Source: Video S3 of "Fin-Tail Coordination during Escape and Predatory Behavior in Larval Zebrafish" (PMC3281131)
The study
The authors film freely swimming zebrafish larvae at high speed, during startle responses and while hunting paramecia, and place landmarks by hand on the midline, both pectoral fins and the prey to measure how fin and tail movements are coordinated.

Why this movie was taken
It is one of three example movies of larvae feeding on paramecia (Paramecium caudatum). The larva is of the Tupfel long fin strain with no treatment; larvae were tested at 7 or 14 days post fertilization, and this one is probably 7 days, though the caption does not say. It is a single transmitted-light view through a dissecting microscope, lit from below, with no fluorescent marker; the larva appears dark on grey. Two or three larvae shared a 55 mm dish with about 100 paramecia. The target paramecium is not labelled, and the other specks and blurred shapes are not identified. Filmed at 506 frames per second; plays at 1/10 real speed. No clock or scale bar is visible.

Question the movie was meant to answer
How do the body, tail and pectoral fins move before, during and after a feeding strike, and how does the larva's position change relative to the prey?

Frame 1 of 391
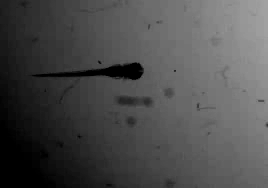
The larva is at rest between swim bouts, its trunk and tail almost straight, with no bend that would show axial muscle driving it forward. Backlighting makes the eyes and head one dense silhouette tapering into the tail. The pectoral fins cannot be made out clearly and are probably folded along the flanks, though thin fins could also be lost at this contrast.

In other work, larvae of this age hunt by sight. Retinal signals reach the optic tectum, the eyes converge, and hindbrain reticulospinal neurons drive spinal circuits that contract left and right trunk muscle alternately. Small turns and slow swims bring the prey in front of the mouth, and a forward lunge, often with suction, captures it. The pectoral fins have their own muscles and beat in time with the tail, but finless larvae swim slowly just as well and just as steadily (PMC4097112), so what the fins do during a hunt is open. Their timing relative to the tail is what this experiment probes.

A small dark speck lies almost straight ahead of the snout, a little over a quarter of a body length away, and another lies beside the trunk. Either could be a paramecium, but one still frame cannot show swimming. The head already points at the first, so that is the likelier target. The head outline is blunt and widest near its front, with no rearward flare from inturned eyes, so the eyes have probably not converged.

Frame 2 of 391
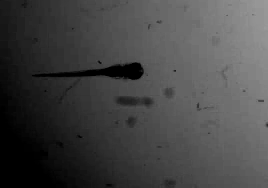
The larva stays at rest: its trunk and tail keep the same nearly straight line, and the snout has not advanced, so no axial contraction has begun that would bend the body. The pectoral fins still cannot be made out, so this says nothing about whether they are active.

The speck ahead of the snout also holds its place, but that does not count against its being a paramecium. If consecutive frames are about 2 ms apart, as the filming rate suggests, a paramecium swimming at the roughly 1 mm per second known from other work would cover only a few micrometres, too little to see here. The interval is likewise too short to show whether the larva is tracking prey or simply pausing between bouts. The faint changes in the background specks are compression, not swimming.

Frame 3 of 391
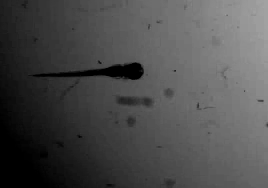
The larva is still resting between bouts. Its snout has not advanced toward the speck ahead, and its trunk keeps the same line, so there is still no sign of the left-right muscle contraction that would begin a swim or strike. The tail now seems to reach slightly farther back, but a larva cannot lengthen its tail in about 2 ms. With the head fixed and no sideways bend, the thin tip has most likely just become easier to see against the dim, compressed background.

The speck in front of the snout has not measurably moved, so the gap to this possible prey is unchanged. A quiet body does not mean a quiet brain: the larva could be processing a visual target without moving, but nothing here shows that it is. The pectoral fins remain unresolved.

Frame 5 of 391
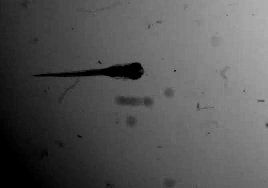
The larva is still holding still between bouts. Over roughly 4 ms its snout does not advance and its trunk does not bend, so there is still no sign that the axial muscle has begun the alternating contraction of a swim or strike. The tail tip now seems to end farther forward, undoing the apparent lengthening noted at frame 3. With the head fixed and no bend, this supports the view that the thin tip is fading in and out of visibility at low contrast rather than moving.

The eyes now stand out a little better as bulges on either side of a paler snout. Their angles cannot be measured, but the head outline stays blunt and widest near the front instead of flaring behind, which argues against convergence, the usual sign of hunting in larval zebrafish. The hunt has probably not yet begun. The speck ahead has not moved measurably, and the gap to this possible prey is unchanged. The flank outline is too ragged to separate folded pectoral fins from the body.

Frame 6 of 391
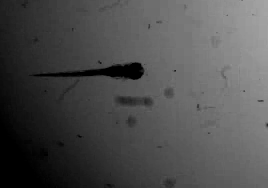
The larva remains at rest between bouts: over about 2 ms the snout keeps its distance from the speck ahead and the trunk stays straight, so the axial muscle has still produced no visible swimming bend. The tail tip again seems to reach farther back while the head stays fixed. This second reversal fits the earlier reading that the thin tip is flickering in and out of visibility.

The speck ahead and the one beside the trunk both hold position, so neither can yet be identified as a swimming paramecium. About 10 ms have now passed since the first frame. That is still short compared with the pauses between bouts known from other work, often hundreds of milliseconds in larvae of this age, so this stillness cannot separate aiming at prey from ordinary rest. The pectoral fins remain unresolved against the flanks.

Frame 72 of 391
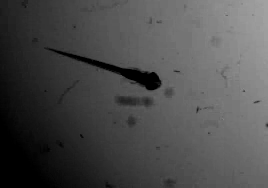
The larva has made an orienting swim bout, probably the opening turn of a hunt, and is holding straight again. About 20 ms after the first frame both pectoral fins began to spread, and a bend to the right then grew along trunk and tail. Within some 16 ms the heading swung about 17° to its right, and smaller tail beats took it to about 20° and carried the snout forward a fifth of a body length. The body was straight again about 80 ms after the bout began. Asymmetric axial contraction, probably driven by reticulospinal neurons, would give such a turn. The fins swept back together once, then beat alternately, and now lie as fine lines close to the flanks. Larval fins are known to do this at the start of slow swimming (PMC4097112).

As the turn began, the blunt head became pointed and flared behind, abruptly on the left and less on the right. The eyes have probably converged, the left one more. In other work the eye opposite the prey converges most on a hunt's first swim (PMC3650304), which here implies prey on the right.

The speck ahead has changed from a dot to a short rod, which suggests a paramecium turning side-on, but the turn left it well to the larva's left. A rod farther ahead on the right is now nearer, about 0.4 body length away, and its bearing has halved from about 33° to 15°. It is the better candidate.

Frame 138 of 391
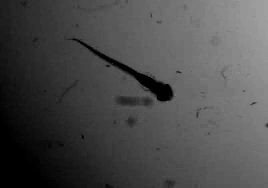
The larva has made a second turn in the same direction and is finishing that bout, as a hunting larva would when lining up prey. It first held still for about 110 ms after the last bout. The right pectoral fin then spread a few milliseconds before the tail bent, and about two tail beats swung the heading a further 14° or so to its right and moved the snout forward about a seventh of a body length. The candidate rod now lies just over a quarter of a body length away and within a few degrees of straight ahead. That rod has moved away from a stationary thread at about a paramecium's pace, which strengthens its case as prey. The original speck is now far out to the left.

Both fins spread at the bout's start, then fell into alternation, the right fin sweeping back before the left. By now the bend is confined to the tail, which straightens as the left fin folds last. Caudal and fin muscle are probably driven by linked hindbrain and spinal circuits. The axial bends probably do the steering and pushing, since finless larvae swim slowly just as well (PMC4097112).

The head outline stays flared behind and has widened a little on the right, fitting a second step of eye convergence. No strike has begun.

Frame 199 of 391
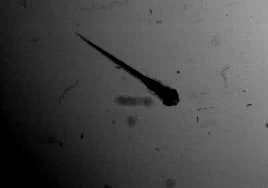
The larva has finished that slow swim and is holding still, in what is probably a pause to re-aim between small approach bouts. Over about 120 ms its snout gained only about one-sixteenth of a body length and its heading changed by no more than a few degrees. The bent tail end has straightened, and the left pectoral fin that was sweeping back now lies close to the flank like the right. Through the last 10 ms, neither snout nor trunk moves, so caudal and fin muscle are probably both near quiet.

The candidate prey has moved clear of the stationary thread at roughly a paramecium's pace, strengthening its case as a swimming animal. Because it moves away to the larva's right, the gap shrank only modestly, to about a fifth of a body length, and it now lies about 5° right of the midline. The head outline keeps its rearward flare on both sides, so the eyes are probably still converged and the larva is still hunting rather than merely resting. No strike has begun.

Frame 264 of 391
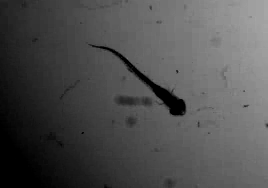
The larva has resumed its approach with two small swim bouts, and the candidate prey stays close to straight ahead. Over about 130 ms its heading swung only another 6 to 7° to its right and its snout gained roughly a tenth of a body length. The first bout began within 10 ms of the last note. As it faded and the tail straightened, the left fin folded while the right stayed out, trailing for about 40 ms. The second bout has just begun. The gap to the rod shrank to about one-seventh of a body length, even though the rod moved on at a paramecium's pace. Repeated turns and closing steps toward one moving rod, with the head still flared as by converged eyes, make hunting very likely.

Over the last 10 ms the tail's right bend passes toward the tip while the left-curled tip uncurls, so caudal muscle is probably contracting in sequence from front to back. The trunk stays fairly straight. Both pectoral fins spread as each bout began and then beat out of step; now the right fin sweeps back ahead of the left. This is the fin pattern known from slow swimming, where it adds no measurable thrust or stability and may instead stir water along the skin for gas exchange (PMC4097112). The head barely advances in those 10 ms, so no lunge has begun.

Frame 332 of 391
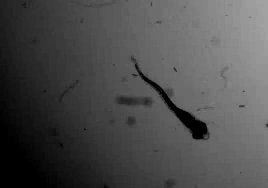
The larva has launched its feeding strike, driving its mouth onto the rod it had been approaching. The last approach bout ended about 90 ms ago. The body then stayed almost straight and nearly still, about an eighth of a body length from the prey, and for roughly 60 ms both pectoral fins were held out from the flanks. From about 15 ms ago the body folded into a strong S, the trunk curved left and the tail right, which turned the head some 15° left and put the prey off to the right of the snout. As the left bend passes toward the tail tip and the trunk straightens, the head swings back to the right and the snout shoots forward more than a fifth of a body length in 10 ms. That is many times faster than the approach, so axial muscle probably supplies most of the thrust. In other work this bend-and-release lunge is called an S-strike (PMC12237402).

The right fin folds while the S is forming and the left as the head starts forward. By mid-lunge neither can be seen, as in other fast larval swimming, which probably reduces drag.

The rod vanishes about 4 ms before this frame, just as a pale rim appears at the snout. This is probably the opened mouth, which in other work generates suction. The head outline keeps its flare, so the eyes are probably still converged. Capture is likely, but the head could still be hiding the prey.

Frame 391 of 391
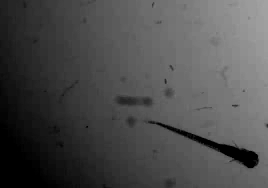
The larva has carried through the strike, turned sharply and slowed to a coast. Since frame 332 its snout has advanced a little over half a body length. Its heading first overshot about 12° farther right. Then a wide C-shaped bend to the left passed down the trunk and tail, swinging the head about 45° left in some 30 ms, and as the bend unwound the head recoiled part-way. The net turn is about 20° left, opposite to the approach turns. The trunk and tail are now almost straight, and the snout creeps forward only about 2% of a body length in 10 ms. Axial muscle has therefore probably gone quiet, leaving water drag to slow the glide.

Both pectoral fins returned within about 10 ms of frame 332. After a few uneven strokes they made two large paired strokes, each carrying both fins from beside the head back toward the flanks, about 26 ms apart and unlike the alternation of the approach. Braking or steadying is plausible. Most recently the right fin was held straight out and is now swinging back, while the left is angled back off the flank.

The pale rim lasted only about 14 ms, fitting a mouth that opened and closed. The head has lost its flare and become blunt again, so the eyes have probably returned from convergence, as in other work at the end of a hunt. No rod remains at the strike site; the faint speck there was present from the start and is not the prey. Capture is now more likely, though swallowing is not visible.

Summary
A larval zebrafish approaches one moving rod, probably a paramecium, in four small bouts, then lunges in an S-strike. In other work, retinal and tectal signals guide such hunts, and hindbrain-spinal circuits drive axial and fin muscle. The times below assume 506 frames per second.

The larva rests, straight, until about 0.02 s. By 0.14 s (frame 72) it has turned about 20° right, and by 0.27 s (frame 138) another 14°. It pauses near 0.39 s (frame 199). Two weaker bouts, starting near 0.40 and 0.50 s, turn it 6-7° more and keep the prey within about 5° of straight ahead (frame 264).

The larva is almost stationary from about 0.56 s to 0.64 s. An S-bend then straightens as it lunges, and the rod disappears at the opening mouth at 0.65 s (just before frame 332). A wide bend to the left follows at about 0.69-0.71 s, and by 0.77 s (frame 391) the larva is coasting slowly, its heading turned left.

The head changes from blunt to pointed and flared as the first turn begins, stays so through every pause, and is blunt again by about 0.71 s. This is probably eye convergence held for the whole hunt. In Video S2 of the same study, where the eyes are visible, they turn inward with the same change of outline and return after the strike.

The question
The movie answers it largely. Before the strike, each bout starts with the pectoral fins spreading, then alternating as the tail makes small bends. The rod's offset falls from about 33° to a few degrees, and the gap from about 0.6 to an eighth of a body length, although the prey keeps swimming. Both fins are held out for about 60 ms before the strike. During it, a strong axial S-bend unwinds, the fins fold and the snout covers the remaining gap within about 10 ms. Afterwards the body bends left and straightens, while the fins make two large paired strokes (about 0.71 and 0.74 s), plausibly to brake or steady the body. Exact fin-tail phase still needs landmarks in every frame. Capture is likely, but swallowing is not visible.

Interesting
1. The larva passed over the speck straight ahead and pursued a rod off to its right. A paramecium seen end-on may be a weaker visual target than one seen side-on, or the choice may have been made before filming. The left side of the head flared first, as expected if the left eye converged most on prey to the right. Confidence is low. Virtual prey of controlled length and bearing would test this.

2. The fins change role with the phase of the hunt. They alternate in the approach, as in ordinary slow swimming, where finless larvae do equally well (PMC4097112); stay out together before the strike while the body is still; fold in the lunge; and beat together afterwards. The fin patterns are well supported; their function is not. Holding them out may keep the larva on station while it aims. Fin ablation, scored by strike accuracy and stopping distance, would test it.

3. A wide left bend follows the strike, and the larva ends turned about 20° left, opposite to its approach turns. The bend is well supported; its role is not. It may brake or reorient the body, or correct the overshoot to the right that follows the S-bend. Comparing hits with misses and strikes of opposite handedness would help separate these.

